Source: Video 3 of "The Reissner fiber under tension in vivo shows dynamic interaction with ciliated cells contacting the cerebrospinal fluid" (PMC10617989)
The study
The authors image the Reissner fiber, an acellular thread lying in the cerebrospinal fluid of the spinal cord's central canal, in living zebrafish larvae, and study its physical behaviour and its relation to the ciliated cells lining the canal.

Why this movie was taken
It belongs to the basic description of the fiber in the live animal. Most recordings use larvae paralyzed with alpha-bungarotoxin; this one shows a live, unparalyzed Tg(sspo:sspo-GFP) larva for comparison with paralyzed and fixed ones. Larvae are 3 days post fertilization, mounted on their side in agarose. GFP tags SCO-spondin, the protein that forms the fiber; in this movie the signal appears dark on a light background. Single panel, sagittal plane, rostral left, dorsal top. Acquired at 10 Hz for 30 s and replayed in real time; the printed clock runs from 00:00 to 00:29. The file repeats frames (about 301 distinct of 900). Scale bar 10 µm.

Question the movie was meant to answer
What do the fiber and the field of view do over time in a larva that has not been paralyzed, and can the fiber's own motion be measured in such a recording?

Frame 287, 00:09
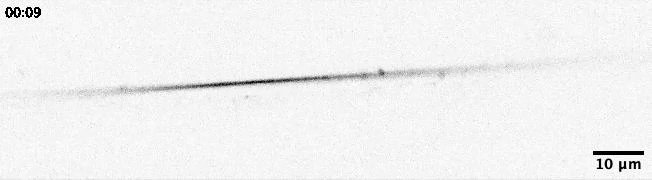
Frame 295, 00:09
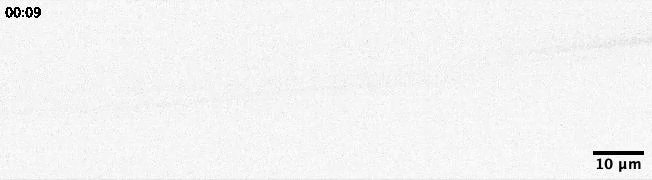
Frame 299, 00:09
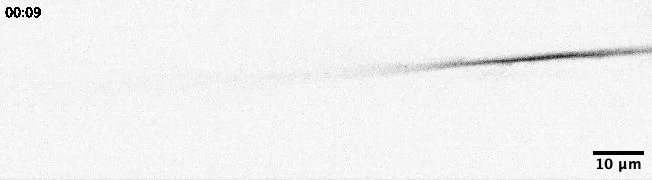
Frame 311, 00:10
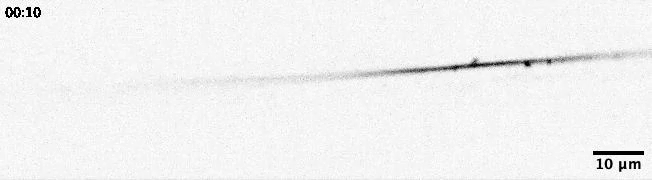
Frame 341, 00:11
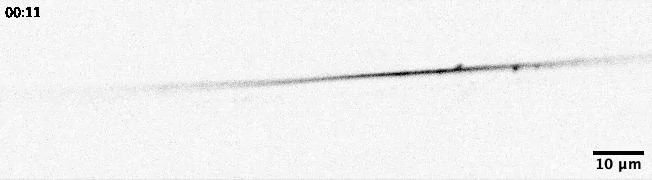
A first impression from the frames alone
The fiber slips tens of micrometres along the canal during jerks, always caudally, then slides back while the tissue recoils the other way. Frames: after each of three jerk bouts the same ordered set of spots reappears farther caudal (about 20, 8 and 8-10 µm). It then slides headward over seconds. Ventral specks, displaced the other way, creep caudally. Recovery is mostly complete but not full: the spots end about 5 µm caudal of their 00:09 position. Inference: the specks mark the canal wall, so the fiber can glide through the canal by far more than its tremor amplitude and be pulled back. The consistent caudal direction is striking, because the change of focus suggests the body tilted in opposite senses during bout 1. That fits shortening or bending of the canal between unequal end attachments better than a left-right swing alone. A slip this large would drag the fiber past cilia and CSF-contacting neurons at every movement, a possible mechanical signal.

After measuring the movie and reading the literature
Spinal fluid fiber slides and shortens during jerks
In one unparalyzed zebrafish larva, in 3 of 3 bouts of jerking, the thread in the spinal canal shot about 10 to 25 micrometres tailward past nearby tissue specks, was briefly about a tenth shorter, and then glided back headward over seconds.

What could not be tested comes first: there is one unparalyzed larva, no second-colour wall marker, no fluid tracer and no neural readout. The claims below are about this larva, and the cause is open.

The authors show the movie to say that contractions prevent measurement of fiber motion. Motion along the canal can nevertheless be read, because the fiber carries a fixed series of spots and faint specks lie ventral to it.

In 3 of 3 bouts the spots jump tailward, by about 21, 8 and 7 µm, and slide headward afterwards, while the specks jump headward and creep back. The specks moved about 4 and 3 µm in bouts 1 and 2; in bout 3 their traces scatter between 2 and 5 µm. Slip past them is about 25, 11 and 9-12 µm. Opposite motion in the same frames excludes drift. The last return has a time constant near 2.3 s, stalls, then resumes at 26 s without a jerk; the spots end 5 µm tailward of their 9 s position. The fiber was already sliding headward before bout 1. Paralyzed and fixed larvae show about 0.2 µm over 25 s.

A second result was not in the first report: after each bout the spots are 14%, 7% and 9% closer and regain their spacing in two to three seconds. In bout 1 four of five pairs agree; the shortest barely changes. In bouts 1 and 2 the speck pattern keeps its spacing at the same times, which argues against tilt. Against this, one earlier frame (287) gives a shortened speck fit, at the peak frame the speck fit is weak, and in bout 3 it fails. Brightness and ripple did not help. I put true shortening at 0.75.

If the canal kept its length, a shortened fiber was fed in from the head side, not pulled from the tail. That narrows the first reader's mechanism without establishing it. Fluid is an equal rival: in embryos each contraction gives a fast fluid displacement and slow counter-flow, though in either direction (PMC6989091). The authors' ~200 ms fiber relaxation is too fast to set the return.

The peak shortening exceeds the prestretch inferred from laser cuts (5% rostral, 0.3% caudal), so the fiber is either more stretched in a moving animal or coils below resolution. I cannot decide.

Figure 1, the figure for this experiment, plots only paralyzed and fixed larvae. New beyond PMC6989091 is slip and shortening of the fiber itself; two key 2020 papers could not be opened.

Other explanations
1. Whole-field drift. Against: fiber and specks move oppositely in the same frames. <0.03.
2. Misidentified spots as a new stretch comes into focus. For: the focal zone also moves caudally, farther than the fiber (peak x ~300 to 521 px). Against: the spots keep order and return continuously to their spacing. 0.03.
3. Tilt in depth faking the shortening. For: cos 30 deg = 0.87; in-focus length falls from ~40 to ~30 µm after bout 1; the frame 287 speck fit. Against: speck scale 1.00 in bouts 1 and 2; in-focus length stays 32-33 µm at 18-22 s when the gap is already back to 60 px, so it does not follow the shortening; a 30 deg tilt would spread 30 µm of fiber over ~15 µm of depth. 0.15.
4. Rotating or leaning appendages. For: spots swap sides of the fiber; one short pair hardly changed. Against: four of five pairs shorten alike. 0.05.
5. Buckling or coiling below resolution instead of elastic recoil. For: 14% exceeds the authors' prestrain (1/20 rostral, 1/300 caudal). Against: no visible widening; centreline ripple rises 0.17 to 0.25 px but is 0.26 px at 20 s with normal length, so it is uninformative. 0.4 as the form of shortening.
6. Slow conveyor transport: wrong speed, reverses sign. <0.02.

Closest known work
Nearest opened: PMC6989091 (Thouvenin 2020, passages): in unanaesthetized 30 hpf embryos in agar, each contraction gives rapid CSF displacement, caudal or rostral, then a slower decaying counter-flow. Same: fast surge, slow reversal over seconds. Left as new: the fiber itself slips past tissue and shortens, at 3 dpf. Differs: beads not fiber, either direction, no strain.
PMC10617989 (source, opened): tension and relaxation from cuts in paralyzed larvae; this movie set aside.
PMC8487547 (review, passages): conveyor-belt movement over days.
PMC4786674 (abstract opening only): CSF-contacting neurons respond to bending.
Orts-Del'Immagine 2020 and Troutwine 2020 were not found by search and not opened; either might mention fiber motion during bending.

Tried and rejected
Speck correlation with the pre-bout pattern fails right after bouts (r~0.2); replaced by a late reference and seeded traces. The late reference itself fits the pre-bout frames only moderately (r 0.54-0.66; a false 1.06 fit in the shorter window), and the specks end ~1.5 µm off their pre-bout place. The trace seeded at 252 px is unreliable before ~17 s. Exponential fits fail after bouts 1 and 2. Fiber brightness as a density check failed: integrated signal rises 53% at frame 305, far above the ~16% predicted, and is at resting level at 14.53 s when the gap is short, so focus dominates. Gap values printed for 9.53 s in a check are interpolated, not measured, and are not used. 'Always caudal' is 3 of 3 bouts in one fish, not a general rule. The first reader's opposite tilts in bout 1 were not tested: depth direction is unknown.

